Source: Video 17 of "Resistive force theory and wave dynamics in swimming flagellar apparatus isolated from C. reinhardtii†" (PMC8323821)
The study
The authors isolate the flagellar apparatus (two flagella, each about 10 µm long, joined at their bases by the basal body) from a wall-less C. reinhardtii strain (SAG 83.81), reactivate it with ATP, and film it to study flagellar beating, coordination between the flagella and swimming.

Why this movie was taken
It is an additional example of an apparatus, not attached to the glass, in a 100 µm deep chamber with casein-blocked glass. There is no cell body and no fluorescent marker. Single-panel, grey-scale phase contrast; the apparatus appears bright on grey. The paper says the basal body looks like a bright sphere in its processed images. Recording was at 1000 frames per second; the printed clock runs from 0 to 3661 msec, and many frames in the file are repeats. Scale bar 5 µm.

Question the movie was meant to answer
How does a free isolated apparatus move over time, and how do its shape, orientation and focus in the image plane behave?

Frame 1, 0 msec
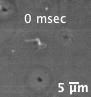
This is the propulsion machinery of *Chlamydomonas* without its cell: two flagella, each about 10 µm long, still joined at their bases by the basal body. In each axoneme, ATP-driven dyneins slide neighbouring microtubule doublets. Structural links and the anchored base turn that sliding into bends, which travel from base to tip. In intact cells the two flagella usually beat together in a breaststroke, coupled largely through fibres linking the basal bodies. With no cell body, membrane or cellular calcium control, and with ATP supplied from outside, the experiment asks what the axonemes and their basal connection can do alone. Because this apparatus is free, every bend can also turn or tilt it, in or out of the focal plane.

At time zero one flagellum lies mostly in focus, with a straight stretch of about 6 µm leading into a sharp bend and then a short segment ending at a bright spot, probably the basal body. That path totals roughly 9 µm, close to a full flagellum. Beyond the spot, a faint curl is probably the second flagellum, strongly bent or tilted out of focus. The unequal shapes suggest different beat phases or a tilted view, but a single frame cannot show whether either flagellum is beating.

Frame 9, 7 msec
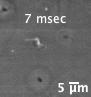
Over these 7 ms the flagellum in focus barely changes shape. Its sharp bend stays about 6 µm from the free end and 2.5 µm from the bright spot, so no bend visibly travels along it. Reactivated *Chlamydomonas* axonemes typically beat at tens of hertz, so 7 ms is only a fraction of a cycle. Dynein activity here could be in a slow phase or weak. A bend that stays put could also be the basal junction itself, so identifying the bright spot as the basal body remains tentative.

The faint partner changes more: its curled outline has given way to a short stub with a dim spot beyond it. It has probably bent or tilted out of focus, and one interval cannot separate the two. The whole apparatus also shifts by roughly half a micrometre. Nearby free particles move slightly less, so flagellar force, drift and Brownian motion could all contribute.

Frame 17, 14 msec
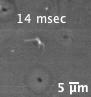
The apparatus opens slightly. The angle at the sharp bend widens by roughly 9°, mainly because the short segment ending at the bright spot swings outward by about 13° while the longer straight part turns only about 4°. Rigid turning within the focal plane cannot produce this, so either the apparatus flexed or a tilt changed its projected angle. Dynein-driven sliding could cause such flexing. The bend still sits about 2.5 µm from the bright spot, so there is still no clear bend travelling along this flagellum.

The faint partner now appears as a continuous hook extending from the bright spot and curving away, in place of the earlier stub and separate dim spot. Probably more of its length has come into focus, perhaps with a real change in curvature. That continuity modestly strengthens the case that the bright spot is the basal body joining two flagella, although a basal junction at the sharp bend is not excluded. Neither coordination nor a full beat can be read yet.

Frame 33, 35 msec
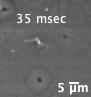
The fainter flagellum is probably beating. Its bend moves outward: the hook of 14 ms folds back sharply, opens into a loop, then fades to a stub with a dim spot beyond. The bend's outermost point goes from about 2 to 4.5 µm from the bright spot in 21 ms, the base-to-tip direction expected if the spot is the basal body and dynein-driven sliding is propagating along the axoneme. Tilt and defocus probably contribute, especially to the final fading.

The loop and stub resemble the outlines at 0 and 7 ms, hinting at a cycle of about 28 ms (roughly 35 Hz), although one repeat is not proof. The earlier emphasis on defocus to explain this flagellum's changes was therefore probably too strong.

The clearer flagellum keeps its sharp bend in place; only the angle narrows slightly again. It may be held bent or weakly active, rocked passively by its partner through the basal connection, so synchronous beating is not evident.

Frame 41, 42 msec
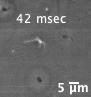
The fainter flagellum appears to start a new beat. Its distant dim spot and stub give way to a continuous hook, with its shoulder only about 2 µm from the bright spot, much as at 14 ms. A bend near the base after the previous one moved outward is what a repeating dynein-driven wave should produce. This second match, again 28 ms apart, strengthens the roughly 35 Hz estimate, though 7 ms sampling is coarse. A faint second limb beside the hook may be the outer part of this flagellum folding back out of focus.

The clearer flagellum's sharp bend again opens, by about 6°, without moving along it, as the bright-spot end swings about 0.7 µm and the free end shifts slightly. Nearby particles barely move, so drift is a poor explanation. Because opening recurs with the hook, the movements seem linked. The partner's beat may rock this flagellum through the basal connection, but its own weak bending or a rhythmic tilt of the whole apparatus could look similar.

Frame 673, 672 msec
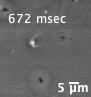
The apparatus is still beating some 23 cycles later, and during these 630 ms both flagella have swept steadily counterclockwise as viewed. They first spread into a line about 15 µm long near 290 ms, then drew into a V as the apparatus shortened on the image and the bright spot brightened. The less active flagellum has swept almost half a circle, its partner only about 75°. Rigid turning within the focal plane would keep their angle constant, so the apparatus is probably turning about an axis tilted away from the line of sight.

The earlier hook still swings and bends, returning to nearly the same outline about every 27-28 ms (36-37 Hz). The other flagellum keeps its sharp bend about 2.5 µm from the bright spot, with its outer part now faint, probably tilted out of focus. With no clear travelling bend, it may be largely passive. Both flagella diverge from the bright spot, making its identity as the basal body more secure.

The basal body has moved about 3 µm, against at most about 1.5 µm for nearby particles, and Brownian rotation would probably give no more than 10-20°. Unbalanced thrust, with one flagellum beating and the other dragged as a bent arm, is a likely cause. In other work, demembranated cells with only one flagellum also rotate steadily, mostly counterclockwise (PMC12053360).

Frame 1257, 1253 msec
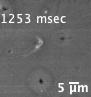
The apparatus keeps beating at about 37 Hz for roughly 21 more cycles while its flagella go on sweeping counterclockwise, the active one by about 150° and the less active one by about 105°. The apparatus looked shortest near 710 ms, then spread out near 1060 ms along almost the same line as at 290 ms, with its ends exchanged. Spreading along one fixed line and shortening in between is what a long structure turning in a plane tilted to the image would show.

The active flagellum now reaches 8-10 µm from the bright spot when extended. It then kinks, shortens to a stub with a dim spot beyond, and extends again after 28 ms, so ATP-driven dynein activity continues.

The other flagellum remains bent toward the same side relative to its partner, so the apparatus still shows the same face and has not flipped over. Its bend now appears 3.5-4 µm from the bright spot and sharper, probably because a different part of it is foreshortened, although slow movement along the axoneme is possible. Within a beat it mainly rocks.

The bright spot moved about 3 µm, more than nearby particles. Sustained turning in one direction fits unbalanced thrust.

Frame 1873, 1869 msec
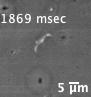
The apparatus still beats at about 37 Hz some 23 cycles later and has swept counterclockwise by roughly another half-circle. It looked short again near 1390 ms and spread out near 1780 ms. Its outlines now repeat those of about 1.4-1.5 s earlier, so one revolution takes roughly that long, or some 53 beats. The sweep is uneven on the image, slow while the flagella are spread and fast while they look short, as expected for a turning plane tilted to the image.

The active flagellum now points nearly opposite to before. Its bend moves outward from about 4 to 7 µm from the bright spot in 14 ms, then the flagellum extends to about 8 µm and repeats, so dynein-driven waves still run base to tip, at some 200 µm/s in projection.

The other flagellum still curves toward the same side, so the apparatus has not flipped, and it only rocks slightly. Its sharp bend now looks much more open, with a small side bump about 2.5 µm from the bright spot. Because much the same shape was seen near 400 ms, a fixed bend seen again from the same angle is more likely than relaxation. The bump might instead be part of the basal junction, so the bright spot's identity stays tentative.

The bright spot moved about 4 µm, but one particle moved about 3 µm, so displacement alone is weak evidence for propulsion.

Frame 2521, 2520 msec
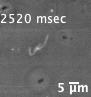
The apparatus has swept counterclockwise by roughly another half-turn and still beats at about 37 Hz, so some 24 cycles later the axonemes show no sign of running short of ATP. It drew together and looked shortest near 2180 ms, then opened again. It is now spread over about 15 µm, with most of both flagella in focus, and gives the clearest view yet of one wave. The active flagellum's bend runs from about 4 to 6 µm from the bright spot in 7 ms and reaches the tip by 14 ms, and a new bend stands near 3 µm by 21 ms. That is roughly 200-300 µm/s in projection, reasonable for an axoneme beating at this rate with about one wavelength along its length.

The other flagellum keeps a gentler bend near 3 µm. Both its parts rock by some 10-15° each cycle while the angle between them changes only about 5°, so it is mostly carried by its partner, though weak bending of its own is possible.

Both arms measure about 9 µm from the bright spot, which strengthens its identity as the basal body. The side bump now lies on the opposite side of the less active flagellum, so some roll is possible.

The basal body moved more than 4 µm while nearby particles moved less than 2 µm, favouring propulsion over shared drift.

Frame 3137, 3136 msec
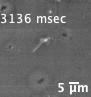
The apparatus is still beating at about 37 Hz some 23 cycles on, and has swept counterclockwise by roughly another half-circle. It was fully spread near 2570 ms, shortened near 2830 ms and is opening again. That makes a little over two revolutions in 3.1 s, as expected from lasting unbalanced thrust.

The active flagellum is foreshortened, reaching less than 6 µm from the bright spot, so it is probably tilted out of the focal plane rather than weakened. Its wave can still be followed: a bright bend moves outward from about 2.6 to nearly 6 µm in 14 ms, fades to a dim spot beyond a stub, and reappears near the base with each beat. Base-to-tip propagation driven by dynein therefore continues at much the same projected speed as before.

The less active flagellum again has a distinct bend 2-2.5 µm from the spot and a straight outer part of about 6 µm, much as at the start, and barely rocks. The return of this shape makes lasting relaxation at 1869 ms unlikely; a persistent bend seen at changing tilt fits better.

The bright spot moved between 5 and 6 µm, against at most about 1.5 µm for nearby particles. It is tracing a loop a few micrometres wide, once per revolution, so this shift comes mostly from turning rather than net swimming.

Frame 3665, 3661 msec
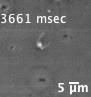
The apparatus keeps beating at about 37 Hz to the end of the recording, with the active flagellum returning to similar outlines about every 28 ms. It is still sweeping counterclockwise: the less active flagellum has gone about 120° and its partner about 55°. The apparatus was fully spread near 3220 ms along the same line as before, and has since drawn into a V, repeating the view at 672 ms about two revolutions later. Lasting unbalanced thrust remains the best explanation, with the basal body displaced more than 3 µm against at most about 0.8 µm for nearby particles.

The active flagellum now reaches 5-7 µm from the bright spot. Its distal part stays faint and no bend can be followed cleanly. It is longest early in the cycle, draws in and curves, then extends again.

The less active flagellum still bends to the same side, about 2.5 µm from the bright spot, but looks more sharply bent. Its bend has kept its place and sense while its apparent angle changed with the turning, which fits a persistent bend viewed at changing tilt, although some real flexing is possible. It rocks only slightly here, so synchronous beating of both flagella was never evident.

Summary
Axonemal dyneins, powered by ATP, slide microtubule doublets; structural links and the basal anchorage turn sliding into travelling bends. The basal body probably transmits their forces between the flagella. One flagellum beat from start to end with a period near 27 ms (36-38 Hz throughout, some 135 beats). Its bends moved from base to tip at about 200-300 µm/s in projection, seen at 14-35, 1869-1883, 2520-2534 and 3143-3157 ms. The rate did not fall, so ATP apparently did not run out.

The other flagellum kept a bend, usually 2-4 µm from the bright spot, that stayed on the same side. No bend travelled along it, and it rocked at its partner's beat, so it may have been nearly passive.

The apparatus also turned, counterclockwise as viewed and without reversing, once per roughly 1.45 s (some 53 beats), about 2.5 turns in all. Unbalanced thrust is the likely cause. Demembranated cells with a single flagellum also rotate, mostly counterclockwise, at about 1.7 turns per second and 46 Hz (PMC12053360); dragging a second, bent flagellum could slow the turning here.

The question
The movie answers much of it. The free apparatus turns in three dimensions rather than flat in the image plane. Twice per turn it spreads to about 15 µm (near 290, 1060, 1780, 2570 and 3220 ms), always along nearly the same line with its ends exchanged, and in between it shortens to about half that length or less. The sweep looks slow when spread and fast when short, and the angle between the flagella opens and closes. A turning axis tilted well away from the line of sight explains all three. The basal body circles within a region about 5 by 7 µm and shifts only 1-3 µm per turn, about as much as free particles drift, so little net swimming is visible; movement along the line of sight is not measured.

Shape changes on two timescales: the active flagellum reshapes every beat, while the partner's bend persists and its apparent angle follows the turning. Focus follows the turning too: both flagella are largely sharp when spread, as at 2520 ms, but faint beside an enlarged bright spot at 672, 2184 and 3661 ms. Tilt, depth and true bending cannot be fully separated in one focal plane, and the basal body is identified only by appearance.

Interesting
1. The flagella are unequally active although they share one bath. This could reflect the different calcium responses of the cis and trans flagella known from other work (cited in PMC11098555), or isolation damage to one axoneme. The asymmetry is fairly certain, its cause unknown. Test: film many apparatuses across calcium levels with cis/trans identity marked.

2. The less active flagellum keeps a bend through about 135 beats. When it lies flat, near 2400-2650 ms, both its parts rock by 10-15° per beat but the angle between them changes only about 5°, so it behaves almost like a rigid bent arm. Its dyneins may be arrested, or a local defect may hold the curve. I am fairly sure the bend persists, but not that dynein holds it. Test: remove ATP or add a dynein inhibitor such as vanadate and see whether it straightens; check structure by electron tomography.

3. Spreading and shortening recur twice per turn on a fixed line for five cycles, so tilt is tied to turning and not to random depth drift. What tilts the turning axis is unknown; a non-planar beat, the out-of-plane bend of the passive arm or simply the starting orientation could do it. Test: track both flagella in three dimensions over many turns, before and after removing the inactive flagellum.

